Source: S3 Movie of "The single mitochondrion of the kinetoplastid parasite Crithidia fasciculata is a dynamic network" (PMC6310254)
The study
Each cell of this mosquito parasite has a single mitochondrion. The authors label it with a fluorescent protein and examine its shape in fixed cells through the cell cycle and in living cells over time, in two cultured forms: swimming nectomonads and adherent, non-motile haptomonads.

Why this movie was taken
It is the live imaging of the adherent form. It shows a rosette of haptomonads, grown attached in a coated glass-bottom dish at 27°C, with no drug treatment mentioned. The cells express mitoGFP (green), a GFP targeted to the mitochondrial matrix; its brightness differs from cell to cell because it is expressed from a plasmid. Top panel: maximum projections of laser scanning confocal z-stacks. Bottom panel: apparently a transmitted-light view of the same field (not described in the caption). The printed clock runs from 00:00:00 to 00:17:00, read as h:min:s, so about 30 s per frame over 35 frames. Scale bar 10 µm.

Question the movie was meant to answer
What does the mitochondrion look like in living attached cells, and does its shape or arrangement change over minutes or stay the same?

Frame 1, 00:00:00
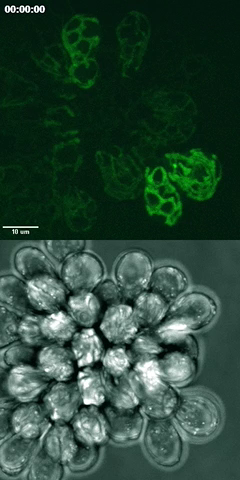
The system is a rosette of attached Crithidia: rounded cell bodies packed at the centre and projecting outward at the rim. In haptomonads generally, a shortened flagellum anchors the cell, and division of attached cells builds such clusters [PMC11520290]. Each cell has one mitochondrion, whose matrix is continuous with the compartment holding the kinetoplast, its mass of mitochondrial DNA near the flagellar base. In related trypanosomatids the organelle's branches spread beneath the microtubule-supported cell surface, and fission has been linked mainly to cell division. The experiment asks whether this single organelle also remodels between divisions, by branches sliding, fusing, or splitting.

At the start, the mitochondria are already branched networks, and they differ between neighbours. In one strongly expressing rim cell, mitoGFP fills thick tubules around a few large, rounded openings; the cell beside it has finer, denser strands, though its outline is repeated, so rocking may have multiplied them. On the opposite side of the rosette, a rim cell holds an open mesh that tapers toward its attached end. There it meets a large loop lying over a second, inner body, so the loop is probably that neighbour's mitochondrion. Dim cells probably carry less reporter rather than less mitochondrion. These differences could reflect cell-cycle stage or snapshots of a changing network; one projection, which flattens depth, cannot decide.

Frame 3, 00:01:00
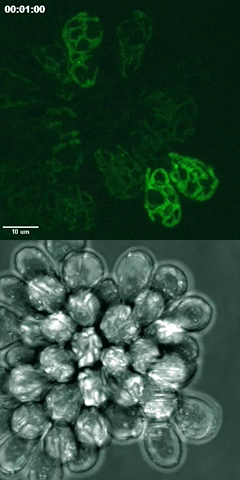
The mitochondrion appears to rearrange within a minute while remaining one connected mesh. The best evidence is the thick-tubuled rim cell: its body stays in place and its inner loop persists, yet one neighbouring opening widens and the strands toward its outer end regroup around smaller holes. Branches sliding along one another, or junctions forming and releasing, could do this; so could the cell rolling about its attachment, which would bring another face of the network into view.

Across the rosette, the inner neighbour's ring is open on one side by 00:30. By 01:00 its signal in the gap has dropped to about a fifth of the rest of the ring, from a broken or thinned tubule or one hidden by tilt. A short spur projects into the ring from the side nearest the rim cell.

The adjoining bright mitochondrion goes from dense curved strands to a clear mesh by 30 s, as expected if rocking during the z-stack had multiplied its strands at the start. Several nearby bodies are streaked or shifted, so attached cells are not motionless, though a swimmer brushing over them could contribute.

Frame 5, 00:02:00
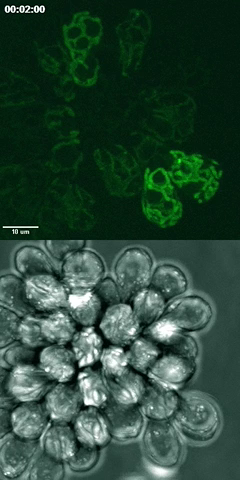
The mitochondria keep rearranging. In the rim cell across the rosette, whose outer outline stays put, the slit beside one opening is squeezed out, leaving three large, rounded openings in the mesh by 00:02:00. Tubules sliding until they meet and merge could do this; cell rotation could too.

The inner neighbour's ring stays open on one side throughout this minute, so the gap has now lasted about 90 s. A thin strand extends along part of it by 00:02:00 but does not yet close it. A bright disturbance over that body at 00:01:30 and 00:02:00 makes the ring weaker evidence than the mesh.

The two strongly expressing neighbours are harder to read. One mitochondrion goes from a closed mesh to a ragged, gapped one by 00:02:00, but its cell's outline is multiplied, so rocking during the z-stack probably broke up the projection; I would not call this fission. The thick-tubuled cell keeps its inner loop, while its outer tubules become crowded and doubled as its own outline blurs and a bright object, probably a swimmer, lies just beyond its outer end. Its outer end is therefore less reliable evidence of remodelling than it was a minute ago.

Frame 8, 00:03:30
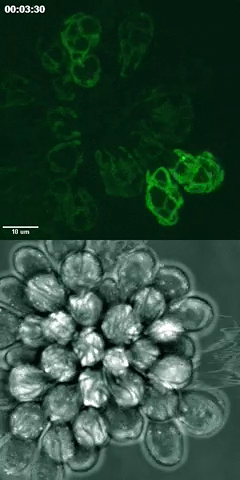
The mitochondria keep changing the layout of their branches but stay connected, and the thick-tubuled rim cell becomes informative again. As its outline settles, the crowded tubules of 00:02:00 resolve into a continuous mesh. From 00:03:00 to 00:03:30 the inner loop persists, the largest opening beyond it grows from about 16 to 20 µm², and the smaller ones change shape. Sliding junctions would move tubule borders this way without breaking the organelle, though a slight turn of the cell could contribute.

Across the rosette, the inner neighbour's ring recloses. A thin, faint strand bridges the gap by 00:03:00, and by 00:03:30 the ring is nearly complete. The spur that projects into it shortens to a stub but does not disappear. A branch growing round to meet the ring's other end could do this, as could a dim tubule returning to view. The rim cell's mesh keeps three main openings.

The ragged neighbour looks largely continuous again within 30 s, supporting motion rather than fission, though its outline is still multiplied. Fainter networks are fading, perhaps through bleaching, so their missing strands are not evidence of loss.

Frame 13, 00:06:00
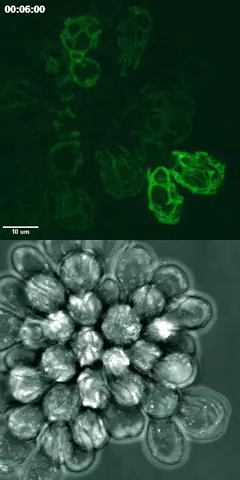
The thick-tubuled rim cell now gives the strongest sign so far that its mitochondrion remodels between divisions. At 00:03:30 cross-strands still divided the organelle beyond its inner loop into one large opening and two smaller ones. By 00:04:30 these have largely given way to one broad opening, which reaches about 32 µm² at 00:05:30 and still dominates at 00:06:00, while tubules crowd at the outer end and along one side. Cross-strands probably slid to the edge, or released at one junction and merged with neighbouring tubules. The cell's outline stays nearly fixed and the inner loop persists, so whole-cell rocking explains this poorly, though a slow roll remains possible. The matrix signal stays connected, with no sign of fission.

Across the rosette, the rim cell's central opening grows steadily from about 10 to 16 µm², while the mesh at its outer end becomes a diffuse haze. In a dimmer rim cell beside it, separate strands also blur into a continuous haze without losing total signal. Tubules may be flattening into sheets, though defocus could look similar. The inner neighbour's ring closes fully by 00:04:30, and its spur lengthens again.

The adjoining mitochondrion alternates between speckled and stranded while its cell's outline is multiplied, again suggesting rocking. Wavy streaks beyond the rosette, gone by 00:04:30, were probably a passing swimmer or beating flagellum; fainter ones appear elsewhere at 00:05:00.

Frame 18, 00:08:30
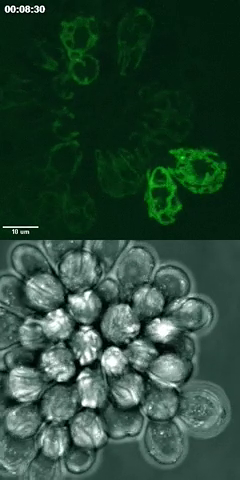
The mitochondria keep opening and re-dividing their meshes, which suggests reversible remodelling. In the rim cell across the rosette, the central opening goes on growing, from about 16 to 23 µm² by 00:08:30, while the opening beside it shrinks almost to nothing. Because one expands gradually as the other contracts, the tubule between them probably slid sideways, rather than snapping at a junction. The cell's outline barely shifts, and the inner neighbour's ring stays closed.

The thick-tubuled rim cell goes the other way. At 00:07:00 a strand marks off a rounded compartment along one side of its broad opening; this is lost at 00:07:30 and clear again at 00:08:00. By 00:08:30 faint strands also begin to cross what remains of the broad opening. Sliding or newly joined branches could rebuild such bridges. A roll could also bring strands from the other face into view, so fusion is unproven.

The dimmer rim cell beside the first loses its haze from 00:08:00, when distinct strands reappear, as if a sheet had opened back into tubules.

The adjoining mitochondrion resolves into a connected mesh around a large opening at 00:07:00, when its cell's outline sharpens, then looks speckled again by 00:08:30 as the outline multiplies. That recovery further supports rocking rather than fragmentation. No mitochondrion shows convincing, lasting fission.

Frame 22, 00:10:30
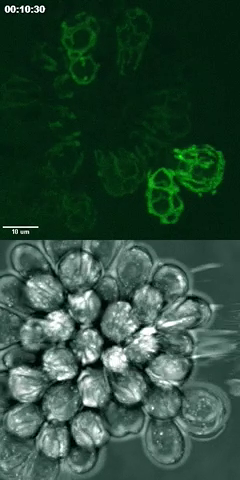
The thick-tubuled rim cell re-partitions its mitochondrion again, in stages. By 00:09:00 a lengthwise strand splits the region beyond the inner loop into two compartments of about 13 and 9 µm². By 00:10:00 this gives way to a faint strand running crosswise, and by 00:10:30 a rounded opening of about 15 µm² lies beyond that strand, flanked by smaller ones. The inner loop keeps its closing cross-strand but nearly doubles, from about 7 to 14 µm². The body barely moves, so sliding or newly joined tubules are likely, though a slow roll could superimpose the far face.

Across the rosette, the rim cell's wide opening lasts the full two minutes, so remodelling is intermittent. At its outer end, a short piece of mitochondrion looks separate from 00:09:30 and lengthens to about 3 µm, either a detached fragment or one joined through a strand too faint to see. The spur inside the inner neighbour's ring persists, probably a blunt branch or a strand seen end-on.

The adjoining mitochondrion is mesh-like until 00:09:30, then speckled, then multiply stranded as its cell's outline repeats, again fitting rocking.

From 00:09:30, bodies along the rim shift, and by 00:10:00 streaks extend beyond them: probably beating flagella or a swimmer pushing past, possibly a cell detaching.

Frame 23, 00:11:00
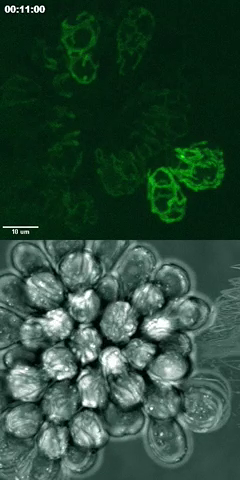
The thick-tubuled rim cell keeps its mitochondrion connected while its internal partitions shift again. The strands along the side facing its neighbour bow inward, so the rounded opening of 00:10:30 shrinks from about 15 to 12 µm² while a smaller opening at the outer end doubles to about 5 µm². The inner loop is still bounded by a cross-strand. Sliding junctions could do this in 30 s, but the cell's outer edge is now slightly doubled, so some of the crowding may be rocking during the z-stack.

Across the rosette, the rim cell's wide opening persists, and its narrow neck still meets the inner neighbour's closed ring at the same place. That stable arrangement, now held for about two and a half minutes, shows that remodelling is not continuous in every cell. The piece at its outer end, which looked separate, is now joined to the network by a faint strand, so it need not have been a fission product.

The adjoining mitochondrion turns ragged as its cell's outline repeats, which again argues against fission.

Beyond the rim, the streaks become a broad fan of fine, wavy lines. Their persistence since 00:10:00 favours a flagellum beating there, perhaps of a lingering swimmer, over a single fast passage. Nearby bodies rearrange, possibly jostled by it.

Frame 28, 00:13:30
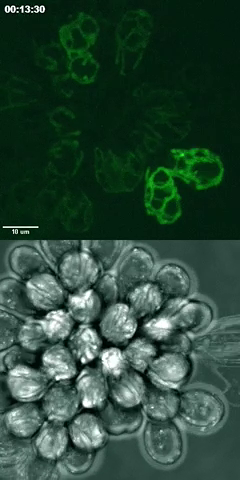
The mitochondrion of the rim cell across the rosette ends its quiet phase, and part of the mechanism is visible. From 00:12:00 a blunt branch pokes into its one wide opening from the outer side, and by 00:13:00 it reaches well into it. By 00:13:30 the opening has shrunk from about 25 to 15 µm², and a second compartment lies beside it toward the outer end. Growth of a branch followed by joining would divide the space this way, but the joining itself is not resolved, and a slow roll could bring in strands from the far face. The inner neighbour's ring persists.

The thick-tubuled rim cell re-partitions too. Its small opening at the outer end expands into a rounded compartment of about 12 µm² by 00:12:00 and 15 µm² by 00:12:30. Two more compartments lie between it and the inner loop from 00:12:00, and all three remain at 00:13:30. The body stays in place, which favours movement within the network over tilt.

The adjoining mitochondrion looks broken at 00:11:30 and ragged at 00:13:00, then becomes a connected mesh around a large opening at 00:13:30 as its cell's outline sharpens. This repeats the recovery seen at 00:07:00 and again argues against lasting fission.

Beyond the rim, a blurred, elongated body appears among the streaks, favouring a lingering, perhaps tethered, flagellate.

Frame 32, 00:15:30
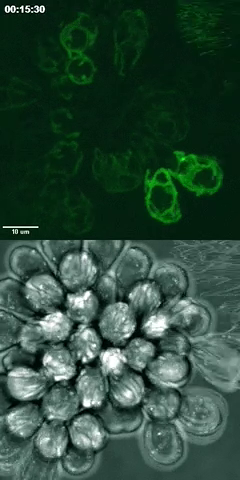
The thick-tubuled rim cell merges its mitochondrial compartments stepwise, the clearest directional remodelling so far. A cross-strand separates two large compartments of about 16 and 13 µm² at 00:14:00; the inner one then enlarges to about 28 µm² as the outer one shrinks to a small, divided ring by 00:15:00. By 00:15:30 one broad opening of about 32 µm² remains, with tubules crowded at its outer end. The inner loop stays closed but shrinks to about 6 µm². The body stays in place, so the junctions probably slid outward and then merged or released, though a slow roll remains possible. In the rim cell across the rosette, the outer partitions also give way to one main opening, while the inner neighbour's ring persists.

The adjoining mitochondrion turns ragged, then looks connected by 00:15:30 even though its cell still rocks, so fission remains unsupported.

Beyond the rim, two elongated bodies converge on one point at 00:14:00 and later blur into a fan. I would replace the lone lingering swimmer with two tethered, pivoting cells; neither carries visible mitoGFP. Farther out, mitoGFP streaks coincide with wavy lines at 00:15:30, probably an expressing swimmer moving during the scan.

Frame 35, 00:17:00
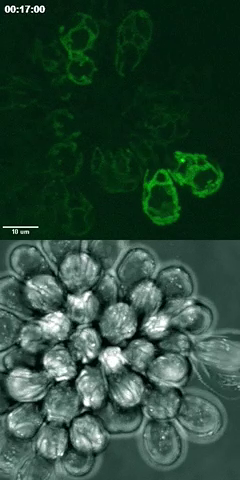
The thick-tubuled rim cell keeps one broad opening for 90 s, but its mitochondrion is still changing. From 00:16:00 faint, sheet-like mitoGFP spreads across part of that opening, at its outer end and beside the inner loop, where a small perforation shows at 00:16:00 and 00:16:30. The thick border evens out, and the inner loop stays closed but small. Matrix flattened into a thin, perforated sheet would look like this; in another film of an attached cell from the same study, a perforated sheet opened into wide gaps.

The rim cell across the rosette keeps its main opening, but a tubule along its outer edge, 4-5 µm long, looks separate at 00:16:00 and 00:16:30 and is a short, bright piece by 00:17:00. This could be a fragment released and contracting, or a branch turning end-on and joined by a strand too faint to see. The inner neighbour's ring lasts.

The adjoining mitochondrion turns speckled at 00:16:30 as its cell's outline doubles, then regains a connected mesh. A dimmer rim cell resolves into a thin, multi-compartment mesh, supporting weak reporter expression rather than less mitochondrion. The distant mitoGFP streaks vanish by 00:16:00, fitting a passing swimmer, while the tethered bodies keep pivoting from one point.

Over 17 minutes, these mitochondria probably remodel intermittently and stay largely connected; single projections cannot separate junction fusion or release from sliding.

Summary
Attached Crithidia each carry one branched mitochondrion, spread as tubules around the cell. Here, the networks repeatedly opened and re-divided while staying largely connected.

In the thick-tubuled rim cell, cross-strands gave way to a broad opening by 00:04:30 (about 32 µm² at 00:05:30). Partitions returned between 00:07:00 and 00:09:00 and shifted through 00:14:00, then merged stepwise into one opening by 00:15:30. Thin, sheet-like matrix spread across part of it from 00:16:00. Its inner loop persisted but varied between about 5 and 14 µm².

Across the rosette, a rim mitochondrion enlarged one opening steadily from 00:04:30 to 00:08:00 and stayed quiet until about 00:12:00. A branch then poked into the opening, which was divided by 00:13:30 and reopened by 00:15:00. Its neck meets a ring lying over a separate inner body, probably that cell's own mitochondrion; the contact may be overlap or a link between sisters. That ring was open on one side from 00:00:30 to about 00:02:30 and then reclosed.

The adjoining bright mitochondrion looked broken at times but always regained a mesh, often as its cell steadied (00:07:00, 00:13:30), so lasting fission was not supported there. Short pieces at the outer edge of the rim mitochondrion looked separate at 00:09:30–00:10:30 and from 00:16:00; the first rejoined, the second was unresolved at the end. Beyond the rim, streaks from 00:10:00 resolved by 00:14:00 into two apparently tethered, pivoting bodies.

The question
The movie answers this partly: clearly on appearance, well on change, poorly on mechanism. The mitochondrion in attached cells is a branched, looped network, sometimes sheet-like, and its arrangement changes over minutes without obvious division.

The best evidence is the thick-tubuled cell at 00:03:30, 00:05:30, 00:13:30 and 00:15:30, where compartments change while a granule in the cell stays within about 2 µm. In the rim mitochondrion across the rosette, one opening grew as its neighbour shrank, which favours sliding borders; its quiet spell shows that change is intermittent.

Maximum projections at 30 s cannot separate sliding from fusion or junction release, or exclude slow cell rolling. Only a few bright cells are readable, and swimmers are not compared.

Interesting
1. *Sheets as an intermediate.* Haze replaced strands in a dim rim cell from 00:04:30 to 00:07:30 without loss of signal, and a perforated film crossed the thick-tubuled cell's opening at the end. In another film from this study, a perforated sheet opened into gaps. Sheets could make or remove openings without fission of the organelle. Confidence is moderate; defocus could mimic haze. Image faster at higher axial resolution.

2. *A lasting inner loop.* In the thick-tubuled cell, the loop at the attached end outlasts changes elsewhere, though it changes size. In T. brucei the kinetoplast is physically tied to the flagellar basal body [PMC5764417]; similar tethering could stabilise the loop. I have low to moderate confidence, from one cell. Co-label the kinetoplast and basal body, then track loops in 3D.

3. *Bright cells in adjacent pairs.* Two strongly expressing neighbours, and the ring-and-mesh pair, suggest sisters that inherited similar plasmid loads. Pairing is visible, but kinship is a guess. Photobleach one partner to see whether the other loses matrix signal.

4. *Pivoting bodies at the rim.* Cells held at one point could be swimmers starting to attach, which begins near the flagellar base, or swimming daughters leaving a rosette; both are known in this species [PMC11520290]. I am fairly sure of the motion and unsure of its direction. Use longer, faster imaging with a flagellar marker.

